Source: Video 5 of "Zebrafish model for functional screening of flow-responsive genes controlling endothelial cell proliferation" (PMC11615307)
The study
The authors knock down candidate genes with morpholinos in zebrafish embryos, with or without blood flow, and count endothelial cell divisions in the intersegmental vessels (ISVs) of the trunk.

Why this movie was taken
It belongs to the functional screen. A living embryo injected with wnk1a morpholino is mounted in agarose. In Video 5 tnnt2a (cardiac troponin) morpholino is co-injected to prevent heartbeat and blood flow; in Video 4 it is not, and flow is present. Red is nls-mCherry driven by fli1a, marking endothelial nuclei. The video legend also lists LifeAct-mClover, but only red is visible here. Single panel: trunk ISVs in the region immediately dorsal to the yolk extension. Zeiss LSM880 Airyscan time lapse, 54 to 70 h post fertilisation; 45 frames, interval not stated, no printed clock. Scale bar 100 µm.

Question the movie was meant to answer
How often, and where, do endothelial nuclei in the ISVs divide in an embryo with wnk1a knocked down?

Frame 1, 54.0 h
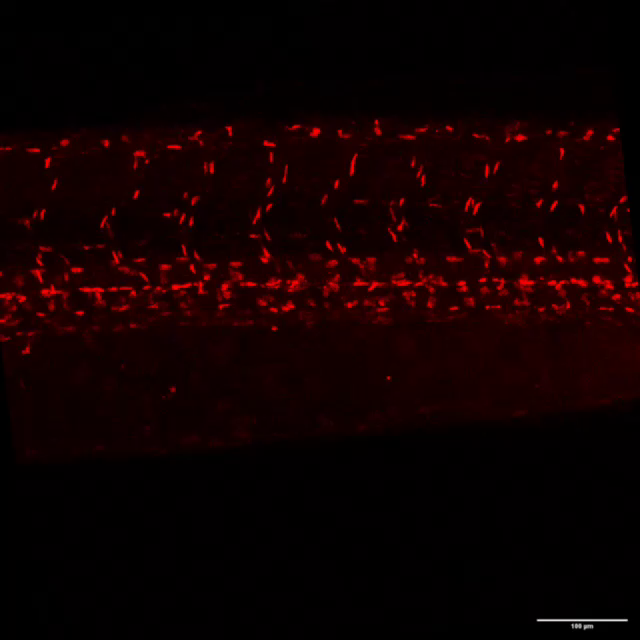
The trunk vasculature of this zebrafish embryo is already laid out. The dense ventral band of endothelial nuclei belongs to the dorsal aorta and posterior cardinal vein above the yolk extension. From it, about eight or nine intersegmental vessels (ISVs) climb between the somites to the dorsal longitudinal anastomotic vessel, the thin row of nuclei along the back. fli1a also marks lymphatic precursors, so the few nuclei lying lengthwise midway up the trunk are probably parachordal cells on the horizontal myoseptum rather than ISV endothelium.

ISVs normally form by sprouting, with migration and division supplying their cells; by this age they are connected and remodelling, and blood flow helps set how often their cells divide. The experiment asks how that rate changes when wnk1a, encoding a kinase linked to ion balance and angiogenesis, is depleted. Nuclei alone cannot show whether blood is flowing.

Most ISV nuclei are slender and aligned with their vessel, as expected of interphase cells stretched along narrow tubes. Several lie side by side: these could be recent daughters, neighbours around one lumen, or overlapping left and right vessels. A division will need to be followed as one nucleus losing its compact mCherry signal at envelope breakdown, then two reappearing.

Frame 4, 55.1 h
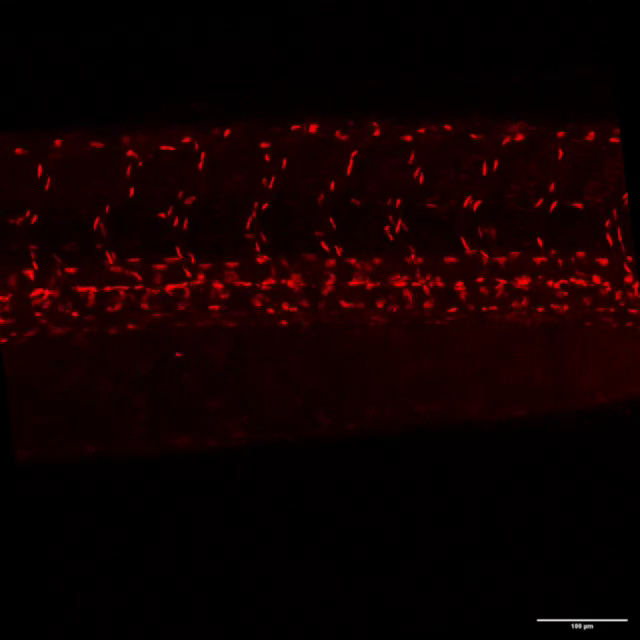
The ISV endothelium is rearranging more clearly than it is dividing. Counting from the end where the yolk is thickest (probably toward the head), a nucleus in the second ISV separates from the dorsal junction and moves ventrally, and the upper two nuclei of the first ISV draw closer. These spacing changes exceed the slow shift of the trunk itself, so the cells or their nuclei are probably gliding along the vessel.

In the third ISV, two nuclei lie side by side until 54.4 h, then form one longer profile by 54.7 h. They have probably slid into line or overlap. They could be daughters of an earlier division, but no parent was seen.

A diffuse mCherry patch low in the seventh ISV could be nuclear protein released at envelope breakdown, or just an out-of-focus nucleus; no daughters confirm mitosis. The isolated bright bodies over the yolk change position between frames, probably fli1a-positive myeloid cells or debris they carry, and do not belong in the ISV count.

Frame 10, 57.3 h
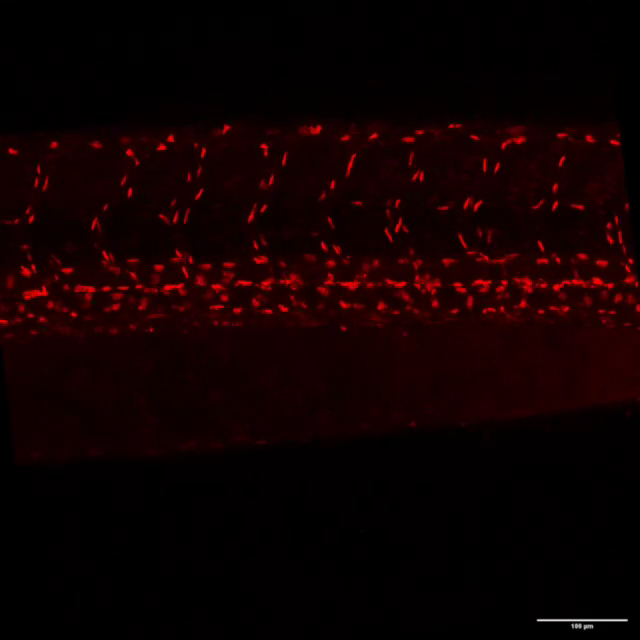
The ISV endothelium keeps rearranging, and the first ISV now shows a probable division. The upper of its two dorsal nuclei shortens up to 56.5 h, loses about 40% of its concentrated mCherry by 56.9 h, and by 57.3 h two compact nuclei lie in line along the vessel about 15 µm apart, each with less than half the original signal. The adjacent nucleus keeps its brightness, so the loss is its own. Envelope breakdown spilling mCherry into the cell, followed by import into two daughters, would do this; the fully dispersed stage was not caught, so it stays probable.

Other gains in spacing are migration. In the third ISV, two mid-trunk nuclei glide dorsally, the leading one about 20 µm, while the long profile above them separates into two, supporting the earlier overlap reading rather than a new division. In the second ISV a nucleus continues ventrally, so neighbouring vessels do not share one direction. A probable parachordal nucleus also travels about 12 µm along the myoseptum toward the seventh ISV.

The seventh ISV's diffuse patch resolves by about 56.2 h into two faint parallel profiles. They could be daughters, but the patch persisted unusually long for mitosis, so out-of-focus nuclei remain plausible.

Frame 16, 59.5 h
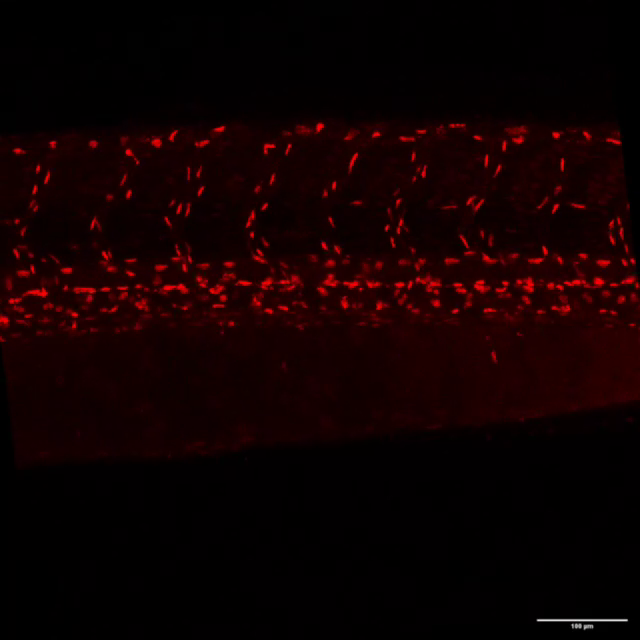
The ISV endothelium probably divides again. Low in the sixth ISV, a nucleus that had stayed one long profile compacts at 58.0 h and is replaced at 58.4 h by two compact nuclei about 12 µm apart, each with roughly half its mCherry. They draw apart to about 17 µm by 59.1 h and both persist, as sisters would; two overlapping nuclei sliding free are less likely.

A less certain division lies at mid-trunk in the first ISV. A bright nucleus stretches and its peak mCherry falls by over a third at 58.7 h, and two weaker profiles follow at 59.1 h, nearly 30 µm apart by 59.5 h. A nucleus sliding past a dim neighbour could also do this. Above it, the earlier probable sisters separate to about 23 µm, mainly because the ventral one slides down.

Elsewhere cells migrate. In the second ISV, a mid-trunk nucleus glides dorsally by more than 10 µm and rounds by 59.1 h without doubling. In the third, two nuclei move dorsally beside one shifting slightly ventrally. The seventh ISV's faint pair sharpens, which favours nuclei coming into focus.

Over the yolk, an elongated nucleus, apparently the same one from 58.0 h, travels about 135 µm away from the presumed head end. This roughly 90 µm/h favours a crawling myeloid cell, probably a macrophage.

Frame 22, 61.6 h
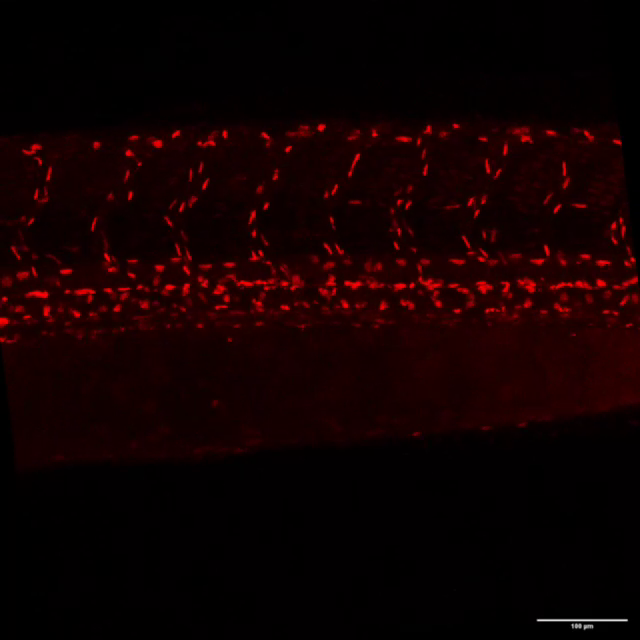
The ISV endothelium shows a further probable division, now in the seventh ISV. The tailward of its two mid-trunk nuclei pinches at 60.2 h and is two by 60.5 h, in line along the vessel, each with about half its mCherry and some 16 µm apart by 61.6 h. No dim stage was caught, so a hidden overlapping nucleus remains possible; the faint limb seen earlier stays with the other nucleus and is not the source. In the sixth ISV another long profile separates end to end by 59.8 h, but it had brightened beforehand, which favours two overlapping nuclei.

In the first ISV, the ventral partner of the mid-trunk candidate glides back dorsally by about 16 µm, while two dim profiles dorsal to it stretch, one along and one across the vessel, beside a brighter neighbour. The leading nucleus climbs toward the dorsal vessel and becomes slender and bent, probably squeezed around the junction.

In the second ISV, the close pair at mid-trunk becomes a single profile by about 60.5 h, while a faint, stretched profile appears just ventral to it. One partner has probably slid down the vessel, although overlap or loss of focus could also explain this. Two nuclei of the third ISV move dorsally by roughly 7–10 µm. Without controls, none of this can be attributed to wnk1a depletion.

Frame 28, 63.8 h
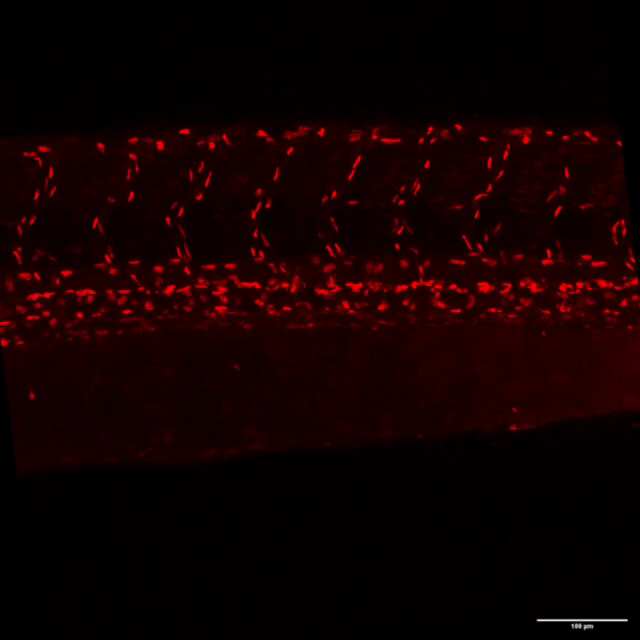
The ISV endothelium redistributes, and I see no convincing new division. In the first ISV, the two dim, stretched nuclei beside the bright mid-trunk one overlap into a single blurred profile around 62.0–62.7 h and come apart again from 63.1 h, one thin along the vessel and one oblique. Both were already separate at 61.6 h, so this doubling is overlap, not mitosis.

Elsewhere migration is also the simpler explanation. In the third ISV a mid-trunk nucleus glides dorsally by about 8 µm. In the seventh, the upper of the probable sisters from 60.5 h climbs dorsally by about 15 µm, first arching against its neighbour, while the lower sister stays in place; new daughters may thus spread along the vessel. In the second ISV, the faint stretched profile becomes a compact nucleus just ventral to its neighbour, supporting the earlier sliding interpretation.

The fifth ISV's long dorsal profile resolves end to end into two only at 63.8 h; it stayed long and sharp beforehand, with steady mCherry throughout, which favours two abutting nuclei over division.

Nuclei therefore meet and part within these narrow tubes without any change in cell number.

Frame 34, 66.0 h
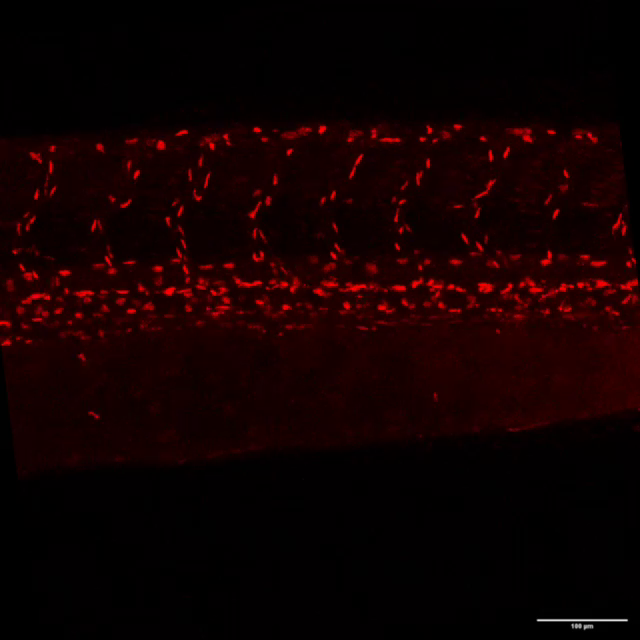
The ISV endothelium continues to rearrange, and cells now also move within the vessels from both ends. In the second ISV, a nucleus that had straddled the dorsal junction slides about 15 µm down into the vessel by 64.5 h. At the base of the first ISV, a slender nucleus appears at 64.2 h and climbs about 15 µm, ending against a mid-trunk nucleus by 65.3 h. Such entries can raise an ISV's cell count without division, and I see no new convincing mitosis.

Several nuclei bend as they move. In the second ISV, a mid-trunk nucleus slides ventrally by roughly 10 µm and curves across the vessel path. A compact nucleus at similar height in the third becomes crescent-shaped by 65.6 h and stays so. Both keep concentrated mCherry, arguing for an intact envelope; probably they are wrapping around a lumen or a bend. The cup at the base of the fourth ISV comes from two parallel profiles already present, so it need not be a mitotic figure.

Directions remain mixed: a sixth-ISV nucleus glides dorsally about 10 µm, while a seventh-ISV nucleus probably slides ventrally to abut its neighbour, making one long profile. The fifth ISV's two dorsal profiles stay end to end, further disfavouring division there.

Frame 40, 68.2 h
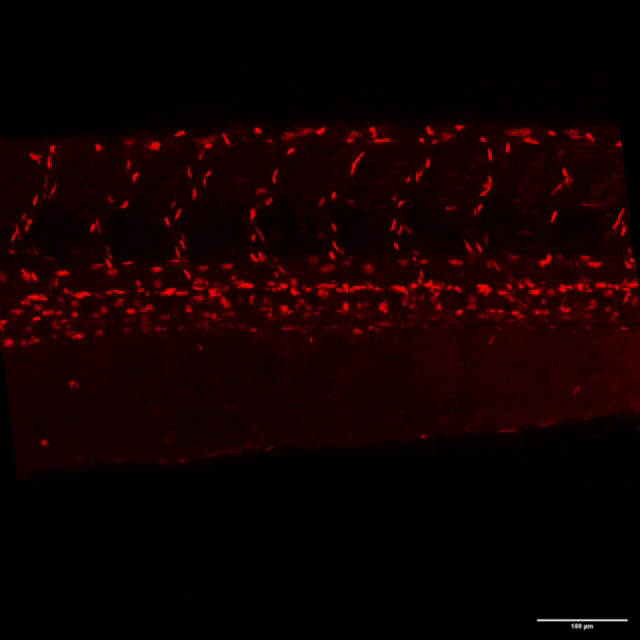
The ISV endothelium is still reshuffling, and again I see no convincing division: no ISV nucleus disperses its mCherry and returns as two. The third ISV's crescent nucleus returns to a compact profile by about 66.4–67.1 h without doubling, so it was probably bending temporarily, or overlapping a neighbour.

Nuclei elsewhere converge rather than multiply. In the eighth ISV, the upper of the two mid-trunk nuclei appears to glide dorsally by about 15 µm and join the pair above, making a branched cluster. The long mid-trunk profile in the seventh ISV shortens by about 67.8 h, probably as its two nuclei overlap further, while the faint lower pair draws together.

The fifth ISV's two dorsal profiles merge back into one arched profile, which argues against newborn sisters and for abutting nuclei, or one long nucleus whose apparent gap was optical. At the base of the fourth ISV, the cup opens again into two side-by-side nuclei. In these tubes, nuclear counts can therefore rise or fall through overlap alone.

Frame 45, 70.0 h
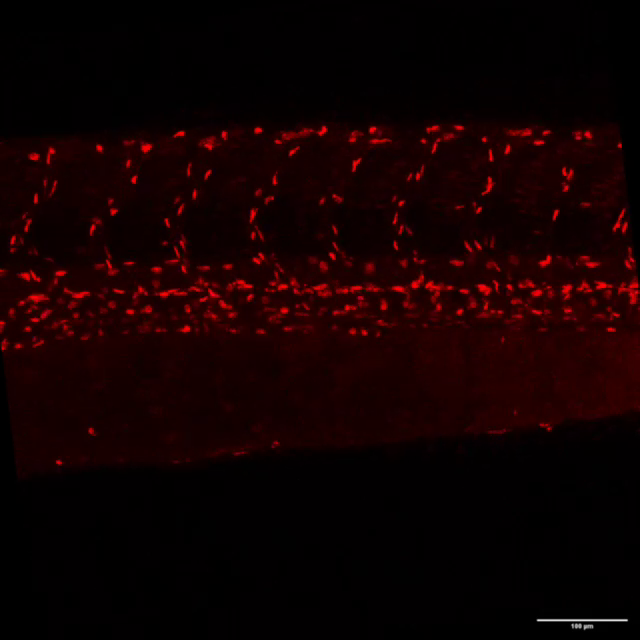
The ISV endothelium ends the recording still rearranging, with no clear new mitosis. In the sixth ISV a dorsal nucleus glides about 20 µm toward the dorsal vessel, while in the second a mid-trunk nucleus moves ventrally by roughly 10–15 µm and rounds up by 70.0 h. Its mCherry stays compact, so the envelope is probably intact.

The eighth ISV's cluster loosens into a forked dorsal pair and a compact nucleus below, as expected of converged neighbours sliding apart. The fifth ISV's arched profile shortens rather than splitting. Low in the seventh, a third slender profile sharpens beside the faint pair; with no parental breakdown seen, it is probably an existing nucleus coming into view.

Over the yolk, one cell advances ventrally by about 55 µm in spurts, fitting a crawling myeloid cell.

The whole recording yields three probable divisions, one each in the first, sixth and seventh ISVs, and one less certain one at mid-trunk in the first. All fall between 56.9 and 60.5 h. Without matched controls, this number cannot be assigned to wnk1a depletion or absent flow, and brief mitoses could fall between frames.

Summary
The intersegmental vessels (ISVs) connect the dorsal aorta and posterior cardinal vein to the dorsal longitudinal vessel. Their cell number can change by division or by migration in and out, and in other zebrafish work venous flow drives endothelial migration upstream along ISVs (PMC6294260). Here the fli1a-driven nls-mCherry follows endothelial nuclei in eight or nine ISVs that are already formed at 54.0 h. Over the next 16 h the vessel pattern persists while nuclei slide, typically 8–20 µm over a few frames, in both directions. Three probable divisions occur early: dorsally in the first ISV at 56.9–57.3 h, low in the sixth at 58.0–58.4 h and at mid-trunk in the seventh at 60.2–60.5 h. A fourth, in the first ISV at 58.7–59.5 h, is less certain. Later the cells mainly rearrange. Nuclei enter the second ISV from its dorsal junction and the first from its base around 64–65 h, bend as in the third ISV's crescent, and overlap or separate as in the eighth. Isolated cells, probably myeloid, crawl over the yolk.

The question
The movie answers it partly. Three probable divisions and one less certain one are seen among eight or nine vessels in 16 h. With roughly 55–60 resolvable nuclei between aorta and dorsal vessel, that is about 5–7%. In each, one nucleus becomes two with about half its mCherry apiece; only the two in the first ISV show a marked dimming first, and overlapping neighbours remain an alternative, especially in the seventh. All fall before 61 h, at dorsal, mid-trunk and low positions, so no preferred site emerges. If 45 frames span 54–70 h, the interval is about 22 min, and envelope breakdown could be missed. Nuclei alone do not reveal whether blood flowed, and without matched controls the rate cannot be attributed to wnk1a depletion.

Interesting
1. ISV nuclei move dorsally and ventrally at the same time, even within one vessel. This could reflect weak directional cues, or differing arterial and venous identity. I am fairly sure of the mixed directions, not the cause. Tracking in arterial and venous reporters, with and without flow and wnk1a morpholino, would test it.

2. A lengthwise nucleus on the horizontal myoseptum approaches the seventh ISV between 54.0 and 66.0 h, by perhaps 20 µm, backs off by about 10 µm around 67.5 h and returns by 70.0 h. It could be a lymphatic precursor probing an ISV. The movement is moderately certain, its identity only probable; a prox1a or lyve1b reporter and Cxcr4 inhibition could test this.

3. The probable divisions cluster within about four hours and then stop, although nuclei keep moving for nine more. Cells may be leaving the cycle as the vessels mature, or imaging may slow them; three or four events could also cluster by chance. I am moderately sure of the events, unsure of the pattern. A histone and cell-cycle reporter imaged every few minutes in several embryos would separate these.

